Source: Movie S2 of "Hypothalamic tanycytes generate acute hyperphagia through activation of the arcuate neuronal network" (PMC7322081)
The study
Tanycytes are glial cells that line the third ventricle, contact the cerebrospinal fluid and send a process into the hypothalamic tissue (parenchyma). The authors stimulate tanycytes in mouse brain slices and in living mice, and test whether this affects other hypothalamic cells and feeding.

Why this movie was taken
To examine calcium signalling when a single tanycyte is stimulated. It shows an acute hypothalamic slice (cut coronally, 300 µm thick) from a wild-type mouse, with no virus or channelrhodopsin, loaded with the calcium dye Rhod-2 AM (brighter when calcium rises) and imaged by multiphoton microscopy. A region within one tanycyte is scanned for a few seconds with a second infrared laser (720 to 730 nm). Single panel: tanycyte layer near the top, small cell bodies deeper in the parenchyma, presumed by the authors to be astrocytes. Pseudocolour, apparently blue (low) through green and red to grey (high); no key is given. The stimulated cell is not marked in the frames seen. No clock or scale bar; frame interval not stated. The microscope field is given elsewhere as 110 × 110 µm.

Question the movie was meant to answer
Does calcium change in the slice when one tanycyte is stimulated and, if so, in which cells and when?

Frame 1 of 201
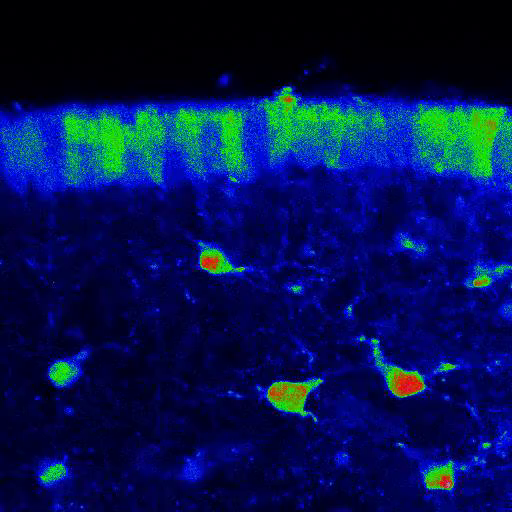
Tanycytes form a single packed layer of columnar glia between the ventricular cerebrospinal fluid, the empty space beyond their apical surface, and the hypothalamic tissue. In other work, each sends a basal process into the parenchyma, where it can meet astrocytes, neurons and vessels; tanycytes respond to ATP and CSF nutrients with calcium rises, and they are coupled by connexin 43 gap junctions. A signal starting in one cell could therefore spread sideways through the layer, by coupling or released ATP, or inward to parenchymal cells. Stimulating one tanycyte with a second infrared laser, without an opsin, tests whether either happens.

The system appears to be at baseline: no wave front or focus of high calcium stands out in the layer, though a single frame cannot exclude ongoing activity. Rhod-2 differs between neighbouring tanycytes in column-like patches that follow the cell bodies, while their basal processes are barely resolved. Deeper, scattered somata with short, tapering processes, presumably astrocytes, are brighter than most tanycytes. That need not mean higher resting calcium, because Rhod-2 AM is not ratiometric and astrocytes often load it avidly; dye uptake could explain both contrasts. Each cell's later change from its own starting level will be the useful measure.

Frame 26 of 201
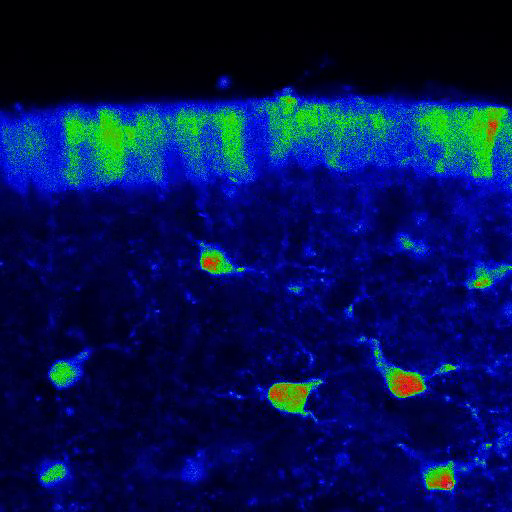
The slice stays essentially at baseline: no tanycyte shows a large calcium rise, no wave moves along the layer, and the presumed astrocytes hold their starting Rhod-2 levels. Over these 26 frames the patchy pattern of brighter and dimmer tanycytes persists, which supports reading it mostly as stable differences in dye uptake or resting state rather than as ongoing signalling. Either the stimulus has not yet been given, or it has produced no detectable response; the frames cannot tell which.

The local changes are small. One group of tanycytes brightens faintly and briefly, then settles, within flicker. At the edge of the field, one tanycyte's apical part becomes slightly brighter and stays so, possibly a weak local calcium change, but it does not spread. Elsewhere in the layer, a dim rounded area with a brighter rim gradually emerges, perhaps a nucleus or a poorly loaded cell; slight focal drift would explain this better than calcium. The steady parenchymal cells provide a useful reference for any later response.

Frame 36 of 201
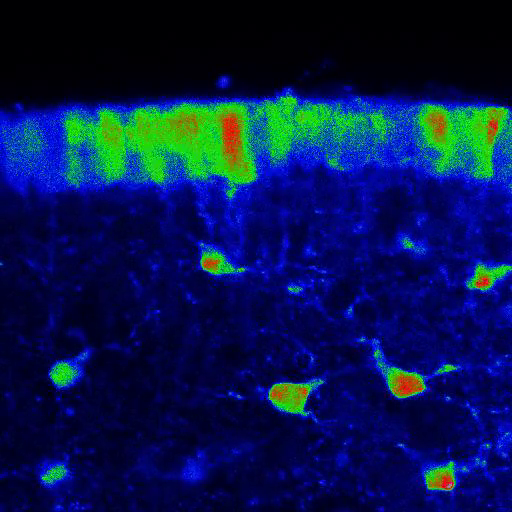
A calcium signal has started in one tanycyte and is now spreading into its neighbours on both sides. From about frame 31, Rhod-2 climbs steadily within this single mid-layer cell while adjacent cells stay at baseline; between frames 34 and 36 it rises sharply and a group of tanycytes on one side brightens along much of their length. The confined ramp followed by a sudden jump makes this the likeliest laser target, although it is unmarked. The laser probably triggers calcium entry or store release, then IP3 through gap junctions or released ATP recruits neighbours; in other work glucose-evoked tanycyte waves need extracellular ATP and P2Y1 receptors [PMC5363357]. The frames cannot separate these routes. Recruitment is lopsided: on the other side the dimly loaded adjacent cell is already rising at frames 35–36, and cells beyond it only slightly.

Thin strands beneath the active cells also brighten, so calcium is probably rising in their basal processes. The presumed astrocyte nearest them is unchanged, but a distant one at the field edge rises clearly at frame 36, before the layer above it responds to this wave.

Earlier, at frames 27–28, a distant tanycyte brightened apically without spreading, probably spontaneously.

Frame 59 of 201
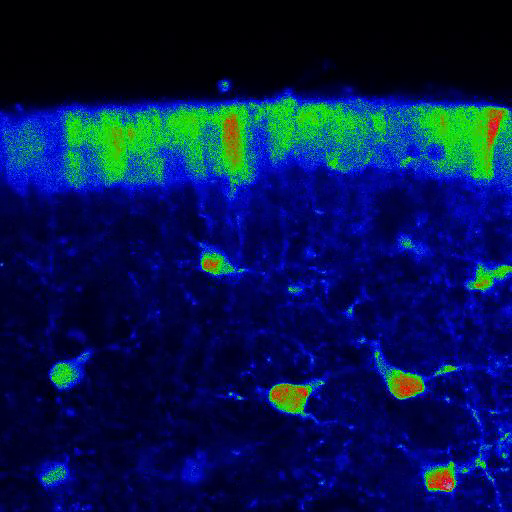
The calcium wave runs outward through the tanycyte layer in both directions, peaks and then recedes, as the cells presumably pump calcium back into the ER and out across the membrane. Tanycytes beside the likely target rise by frame 36, those farther off by frames 38–42, and cells toward both ends of the field only by about frames 43–48, with smaller rises at greater distance. The dimly loaded cell next to the target rises too, ahead of the cells beyond it, so the wave passes from cell to cell without a visible gap. Such delay and weakening fit a signal that is relayed or diffuses and fades as it goes. Rhod-2 in and near the target is highest around frame 40, then falls through frame 59; the target stays well above its neighbours, as expected if it received the strongest load. The basal strands dim with their cell bodies, supporting a real calcium transient there.

The field-edge presumed astrocyte peaks at frame 37 and is almost back to baseline by about frame 47. It fired before the wave reached the tanycytes above it, so a long process from an activated tanycyte, or coincidental spontaneous activity, would fit better than the local wave front. The astrocyte nearest the target shows no clear response. A deep one, with branching processes beside it, brightens slightly from about frame 47 and more clearly from frame 52.

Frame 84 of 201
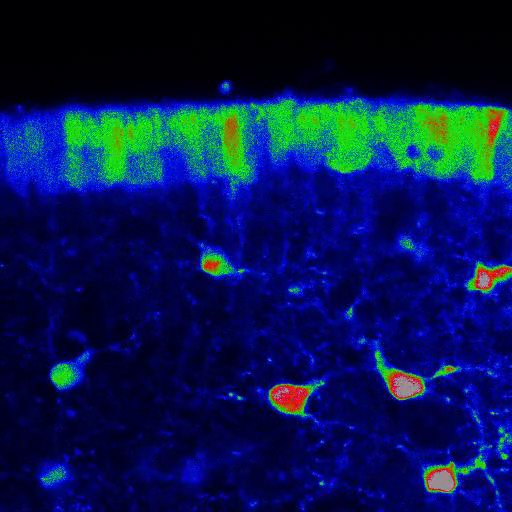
The calcium signal now becomes strong in the parenchyma as the tanycyte wave fades: several presumed astrocytes on one side of the field become active, roughly 40 frames after the layer peaked. The deep cell noted earlier climbs in steps, near frames 52–56 and 72, then jumps together with two large neighbours between frames 78 and 82. The field-edge cell, which fired briefly with the first wave, fires again more strongly in soma and process between frames 81 and 84. Their outlines hold while the cells on the other side stay flat, so focal drift is a weak explanation.

The order does not follow distance from the likely target, whose nearest presumed astrocyte has not responded. Simple radial ATP diffusion therefore fits poorly. The near-simultaneous jump would fit relay through a coupled network; in other work, connexin 43 links tanycytes and parenchymal astrocytes into one network [PMC6275304]. Tanycyte processes ending at depth or coordinated spontaneous activity remain possible.

The target stays slightly elevated. In the layer, the dim rounded area fills in from about frame 67, which suggests a slow calcium rise. A tanycyte near the edge brightens apically from frame 81, two to three frames after the deeper astrocytes, so the signal may now be passing back toward the layer.

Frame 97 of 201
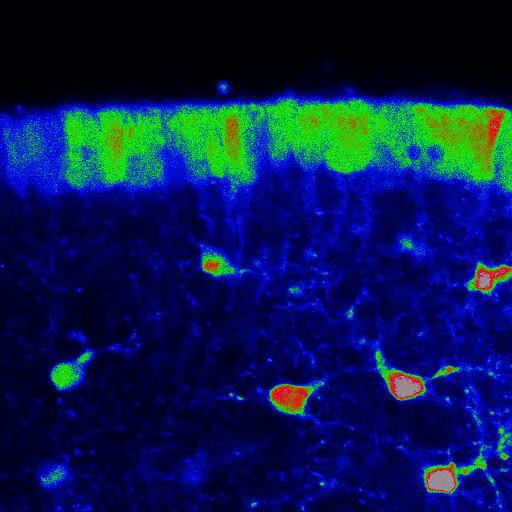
A second episode of calcium activity is building in the tanycyte layer, mainly away from the likely target and on the same side as the active presumed astrocytes. From the tanycyte that brightened at frame 81, Rhod-2 rises apically in the cells on either side by frames 85–92, joining already active cells into one group; the cells around the formerly dim area rise as well. By frame 97 most of the group near the edge is past its peak, after the outermost tanycytes brightened from about frames 89–94. This cell-to-cell sequence suggests local recruitment, by coupling or ATP. Because the deeper astrocytes jumped just before it, feedback from them is possible, as are a late effect of stimulation or spontaneous activity.

Activity is also returning toward the target: the basal part of the tanycyte beside it brightens at frames 91–94 and holds, while the target itself and its nearest astrocyte change little.

The presumed astrocyte at the field edge falls until frame 94, then fires again at frames 95–96, probably repeated IP3-driven store release. One large deeper astrocyte eases while the deepest stays near the top of the display range, where further change would be hidden, so the parenchymal cells are not in step.

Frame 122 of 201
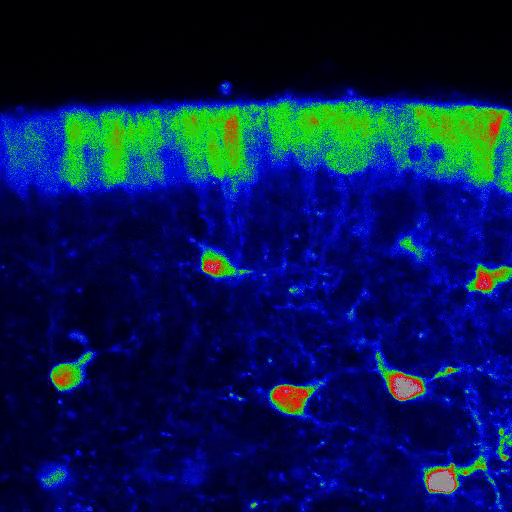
The second calcium episode spreads across the rest of the tanycyte layer and then subsides. Between frames 96 and 103, tanycytes on the far side of the likely target brighten together as a broad group, those nearest the target slightly last, while the group where the episode began is already fading. The rise is much weaker than the first wave and mostly gone by about frame 110; the target itself hardly changes. Its small response could reflect calcium still raised, depleted stores or desensitised receptors. The basal part of the tanycyte beside it stays raised.

The presumed astrocytes remain out of step. On the formerly quiet side, one rises briefly at frames 97–101, with the tanycytes above it, then again in soma and process from frame 119. The timing fits a signal shared between layer and parenchyma, though not its direction. The astrocyte nearest the target rises at last, from about frame 102 to 114, and holds; it had missed the first wave, so direct delivery from the target looks unlikely. The field-edge cell eases by frame 105 to a raised plateau, while the deepest stays high. A small soma with short processes under the layer brightens from about frame 117. Outlines nearby sharpen too, so slight focal drift may add to the smaller changes.

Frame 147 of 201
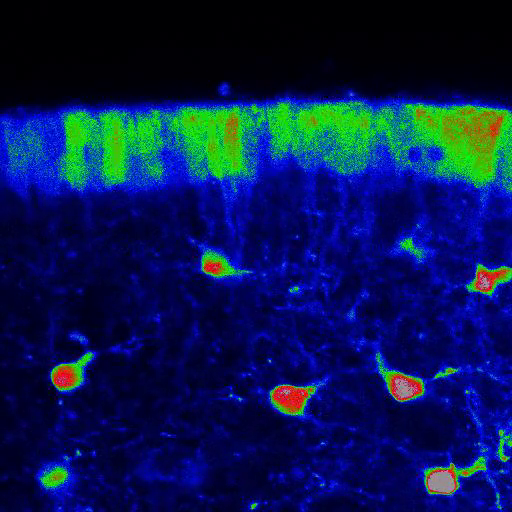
Calcium activity becomes strong and lasting in a presumed astrocyte on the formerly quiet side, about 100 frames after the layer peaked. Its transient at frames 119–125 fades by about frame 130. The same cell then jumps to a much higher Rhod-2 level between frames 136 and 139 and holds it, probably by IP3-driven store release. Its outline does not change, which argues against focal drift. A dimmer cell deeper on that side rises at frames 145–147, with small profiles beside it.

The tanycyte directly above brightens along its length, basal process included, from about frame 121 to 127 and stays partly raised. It follows the astrocyte's brief transient by about two frames, which would fit a signal passing up from astrocyte to tanycyte, although the astrocyte's larger jump has no fresh rise above it. Relay between astrocytes or spontaneous activity could explain that jump.

Near the field edge, the astrocyte there climbs again by frames 133–135, the outermost tanycyte brightens at frames 136–141, and the tanycytes just inside follow, peaking near frames 141–145, mainly apically. The order suggests recruitment inward from the edge; the outermost cell is fading again by frame 147. The formerly dim area keeps fading and the likely target changes little.

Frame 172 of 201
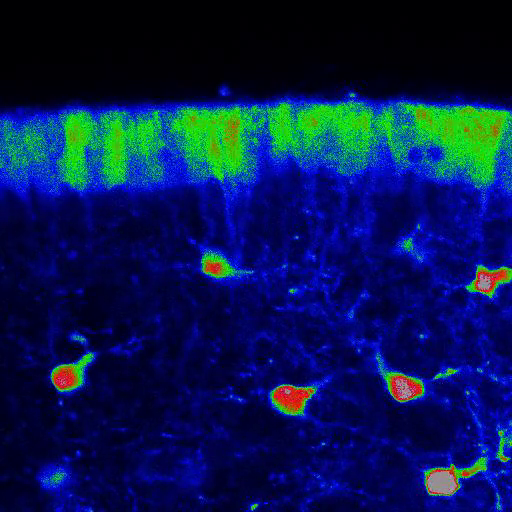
Calcium activity is subsiding through most of the slice, and no new wave crosses the tanycyte layer. The tanycyte group near the field edge falls from its apical peak, mostly by frame 159, then levels off still raised, as expected if pumping back into the ER and out of the cell approaches balance with residual release or entry. The basal process below this group stays visible, even slightly clearer, but slight focal change could explain so small a difference. The likely target changes little.

The presumed astrocytes still act separately. The dim, deep cell that rose at frames 145–147 holds until about frame 152, then fades by frame 163 along with the small profiles beside it, so this was a brief transient. Its neighbour stays high, as does the deepest cell on the other side, while the field-edge astrocyte climbs slightly by about frame 153. Such different durations suggest cell-by-cell control more than one shared wave.

At the far end of the layer, previously dim tanycytes begin to brighten at frames 171–172, with no rise in the presumed astrocytes below them, so this looks like a separate event within the layer.

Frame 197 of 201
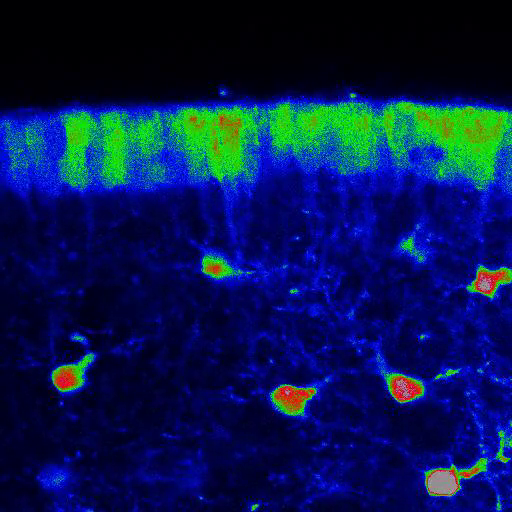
The slice is settling into a raised but uneven calcium state after one more local tanycyte event. The dim tanycytes at the far end of the layer brighten to a peak at frames 173–174, rising further than they did in the first wave, and fade most of the way by about frame 185. The event spans neighbouring tanycytes there and only faintly reaches the next, brighter one, so recruitment is short-range. The presumed astrocytes below do not respond.

The likely target and a nearby tanycyte brighten slightly in their apical parts from about frame 185 and stay so to frame 197. A modest renewed release or entry of calcium there is possible, but slight focal change could also explain it.

Among the presumed astrocytes, the deepest and field-edge cells stay high, and the late responder on the formerly quiet side holds most of its rise. The two large cells that jumped near frame 80 drift down, and the astrocyte nearest the target falls back toward its starting level, so calcium clearance is overtaking release or entry in these cells. The small soma under the layer brightens again at about frame 192. The somata that stay high could reflect continued calcium entry or slow clearance, without any continuing drive from the target.

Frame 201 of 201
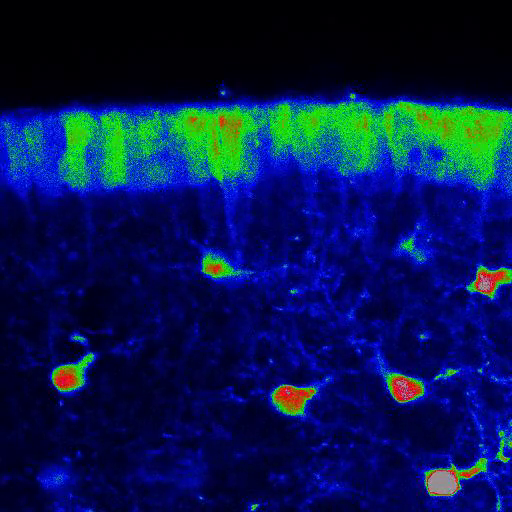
The slice holds its raised, uneven calcium state through the last five frames: Rhod-2 in the tanycytes and presumed astrocytes varies only within frame-to-frame flicker, and no new wave begins. The cells that remain high have therefore probably reached a slow balance between calcium release or entry and its removal, although Rhod-2 cannot give absolute calcium levels.

Over the whole movie, calcium rose first in one tanycyte, the likely target, then within about ten frames outward through the layer on both sides and apparently down basal processes. That ordered delay supports direct spread by coupling or released ATP. One distant presumed astrocyte fired with the start of this wave; the others followed much later, not in order of distance. A second, weaker episode began in the layer near that cell just after several astrocytes jumped together, and crossed to the target's other side. These later events fit signals relayed in both directions between layer and parenchyma, but with an unmarked stimulus, a short baseline that already held one tanycyte event, and no unstimulated slice, spontaneous activity cannot be excluded.

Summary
Tanycytes form a coupled glial layer between the cerebrospinal fluid and the hypothalamus, and their basal processes can carry signals inward. Here, after a largely quiet baseline, Rhod-2 climbs in one tanycyte, the likely laser target, from about frame 31. Between frames 34 and 36 the rise jumps and recruits neighbours, with apparent signal in the basal processes. The wave then runs outward on both sides, weakening, and nears the ends of the field by frames 43–48; it peaks near frame 40 at the target and recedes by frame 59, presumably as pumps clear calcium. Spread could use connexin coupling, released ATP or both.

One presumed astrocyte at the field edge fires briefly at frames 36–37. Three deeper ones jump together at frames 78–82, and the edge cell fires again. A second, weaker tanycyte episode starts near the edge at frame 81 and reaches the target's other side by frames 96–103. The astrocyte nearest the target rises modestly only from about frame 102, and one on the formerly quiet side jumps at frames 136–139. Several astrocytes remain high at frame 201, while others had brief rises.

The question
The movie answers it partly. Calcium does change: frames 31–48 show one tanycyte leading and its neighbours following with increasing delay, which supports spread through the layer. Presumed astrocytes also rise, one at frame 36 and most at frames 78–84 or later, but not in order of distance. Whether the target caused these rises is unresolved, because the stimulus is unmarked, the baseline is short and already holds one tanycyte event, and no unstimulated slice is shown. The authors' supplementary legend places the parenchymal rise some 70 s after stimulation; if that is the frame 78–84 group and the stimulus began near frame 31, a frame lasts roughly 1.5 s. The parenchymal cells' identity rests on shape.

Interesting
1. The field-edge astrocyte fires at frame 36, about ten frames before the wave reaches the tanycytes above it. A long tanycyte process could carry a direct signal, or the timing could be chance. In the paper's Movie S3, a presumed astrocyte below a stimulated tanycyte's process rises about 12–14 frames after that tanycyte starts, so frame 36 is early. Confidence is low. Repeated stimulation of the same tanycyte, with P2 receptor or connexin block, would test this.

2. Parenchymal cells differ greatly in duration: the deepest remains high to frame 201, while a dim cell's rise lasts under 20 frames. The deepest cell sits near the display ceiling from frame 80, so its own later changes are hidden. Sustained entry, slow clearance, mitochondrial Rhod-2 or light stress could contribute, and resting cortical astrocytes in living rats also show calcium plateaus averaging 160 s [PMC387267]. Removing external calcium, blocking store refilling and imaging without stimulation would help, with cell-type labels.

3. Two round, dye-excluding areas lie basally in the layer, the first visible from about frame 7–10 and the second from about frame 40; neither is evident in frame 1. They stay dark while calcium rises around them. They could be vacuoles or lipid droplets, which some tanycytes contain in other work [PMC11298547]; gradual appearance during slow drift suggests they came into focus more than formed. Confidence is low. Lipid dye and z-stacks would distinguish these.

